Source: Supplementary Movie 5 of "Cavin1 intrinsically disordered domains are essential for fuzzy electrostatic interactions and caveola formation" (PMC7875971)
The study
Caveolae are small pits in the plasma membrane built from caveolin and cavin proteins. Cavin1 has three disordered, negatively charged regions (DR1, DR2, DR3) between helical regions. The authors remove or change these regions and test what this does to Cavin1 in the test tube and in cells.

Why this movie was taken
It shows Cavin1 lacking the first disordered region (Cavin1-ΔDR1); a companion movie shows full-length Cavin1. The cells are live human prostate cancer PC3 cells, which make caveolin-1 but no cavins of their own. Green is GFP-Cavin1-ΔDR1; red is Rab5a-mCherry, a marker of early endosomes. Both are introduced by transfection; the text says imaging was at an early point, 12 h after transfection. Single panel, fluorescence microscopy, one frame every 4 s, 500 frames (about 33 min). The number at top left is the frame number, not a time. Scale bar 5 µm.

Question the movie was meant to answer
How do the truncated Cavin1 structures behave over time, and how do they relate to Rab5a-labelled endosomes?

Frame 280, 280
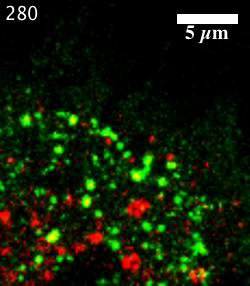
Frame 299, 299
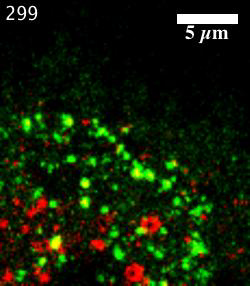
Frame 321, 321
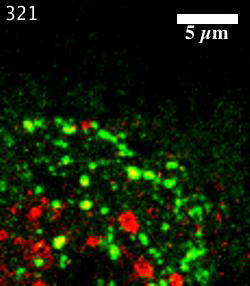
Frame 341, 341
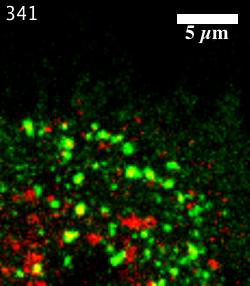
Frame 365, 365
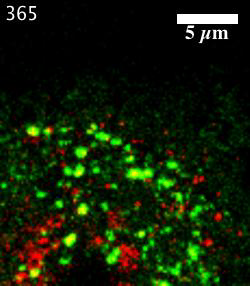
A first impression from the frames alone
Cavin1-ΔDR1 bodies form beaded strands that split and rejoin instead of rounding into one drop. Frames: an L-shaped assembly becomes two adjoining bodies (280–321), then a bar that persists near the border to 500. A two-lobed strand at 400–404 is split by 424–428. A compact left group opens into several puncta by 500. Established knowledge: liquid droplets that touch usually relax into one sphere, whereas solid, gel-like or separately membrane-bound units do not. Inference: without DR1 the assemblies may be sticky but non-fluid, or each may be a separate coated membrane patch held to a shared scaffold. Diffraction hides the connections, so the material state is not shown.

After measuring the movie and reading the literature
Touching Cavin1-mutant bodies stay lumpy, not round
In one cell, bright bodies of a shortened caveola protein touched and stayed lobed for minutes, and a few came apart and touched again, but liquid-like Cavin1 droplets in the same paper also stay lobed after contact, so the shape does not show that the bodies are solid.

What this movie cannot test comes first: whether the bodies are gel or liquid, whether their necks are continuous, and whether they are membrane-bound. It is one cell, with no photobleaching and no caveolin or membrane marker.

Cavin1 lacking its first disordered region forms gels when purified. The first reader saw bodies that form beaded strands, split and rejoin, and suggested sticky non-fluid matter or membrane patches on a scaffold.

The listed events are real. Near the border two bodies and a small bridging body form an L, fold together and reappear as adjoining lobes. The resulting bar stays elongated for about 14 minutes. One pair to the left is joined, apart, joined and apart again over frames 404-452. A nearby group closes and opens. Drift is small, and no bleaching or splice was found. But such behaviour is rare: automatic counting finds split-and-rejoin in 0 of 87 early and 2 of 86 late pair-windows, and any joined/apart change in 7 of 87 and 18 of 86. Full-length Cavin1 gives 2 of 23 changes and no rejoining, too few to compare.

The step from shape to material state fails its control. Of two contacts followed in fast-exchanging DR3mut9 droplets, one stayed two-lobed for about 320 s and one merged within four frames. Fig. 8e shows the lobed pair. Fluid ΔDR3 droplets also touch and part. Full-length Cavin1 forms border chains and shifting clusters, and elongated large objects are at least as frequent there, with few objects.

A rigid shared scaffold is not supported. Injected co-moving pairs score 0.92-0.94, whereas real neighbours score about zero. The touching pair is held no more tightly than an untouched neighbour. A static edge or actin template remains possible.

My reading is separate caveola-rich puncta or clusters that meet and part, a few adhering. Touching gel bodies remain a serious rival. The paper already states early puncta fusion, shows non-spherical gels in vitro, and shows lumpy CAV1-positive clusters in fixed cells. Its Fig. 6f uses only six frames of this movie, for Rab5a. Caveolar fission-fusion, clustering and alignment are known. What is left is a short time course in one cell. Against my reading stand the bar's size and persistence and the late rise in joined/apart changes, which I cannot explain. Bleaching one lobe of ΔDR1 in cells, beside full-length Cavin1 and with a CAV1 marker, would decide.

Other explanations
1. Gel-like ΔDR1 aggregate (about 30%; may coexist). For: purified ΔDR1 forms non-spherical coacervates with virtually no recovery; clusters in fixed cells are lumpy. Against: clean separation and rejoining of A and B is hard for a merged gel, though easy for two gel bodies that only touch. Non-rounding does not decide: in Movie 6 one DR3mut9 pair touched at frame ~142-144 and was bilobed to 305 (~320 s, aspect ratio 2.0-2.4 falling to 1.34-1.51), but another pair merged to 1.14 within four frames, then fluctuated 1.1-1.5. So 1 of 2 upper-droplet contacts stayed clearly lobed; the test is not diagnostic, but nor is it void. ΔDR3 droplets also sit as doublets and part.
2. Rigid shared scaffold moving the lobes together (about 3%). Test run with a positive control: injected pairs with shared steps give correlation 0.92-0.94, independent ones -0.03 to 0.00; real neighbours give 0.00-0.05 in 261-500, including 0.05 under 1 µm, n=11. A-B distance spread, 0.24 µm, is wider than the untouched pair B-C, 0.16 µm. A static template (cell edge, actin) that only confines puncta is not excluded.
3. Unrelated puncta crossing (about 7% for the main cases). Unlikely for the 14 min bar; not excluded for single short contacts or the 2 automatic rejoinings.
4. Drift, bleaching, splicing: not supported.

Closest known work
Nearest opened: PMC7875971 (source; passages and figures). Same protein, non-spherical gel in vitro, tethered lumpy clusters in fixed cells, early puncta fusion stated. Left as new: only a time course of one bar and a few contacts that part and rejoin at the early stage.
PMC7054752 (opened, passages; review): caveolae show short-range fission-fusion cycles and align with actin; filamin A restricts lateral motion. Not ΔDR1.
PMC6307745 (opened, passages): EHD proteins promote interlinked caveolar clusters; caveolin linear arrays beside cell junctions; rear accumulation. Different setting.
Abstracts only: PMC8800513 (CAV1 vesicle dwelling and clustering), PMC11788481, PMC8924231, PMC8811844 (arrested coalescence in other condensates), PMC6863396 (caveolae at the cell rear).

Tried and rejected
Non-rounding as proof of non-fluidity: not diagnostic, 1 of 2 fluid contacts stayed clearly lobed. Pair distance as proof of a tether: untouched pair is tighter. Rigid scaffold co-motion: absent, and the test finds injected co-moving pairs. ΔDR1-specific elongation: 17-31% of large objects with aspect ratio >2 against 22-46% in full-length, few full-length objects. Reversible docking as a common behaviour: 2 of 86, rejected as common. First lobe tracking lost lobe A and was discarded. Alignment of the bar with a dark notch from ~400: seen, not measured. Correction to the first version: drift had not been measured; a check now does so.

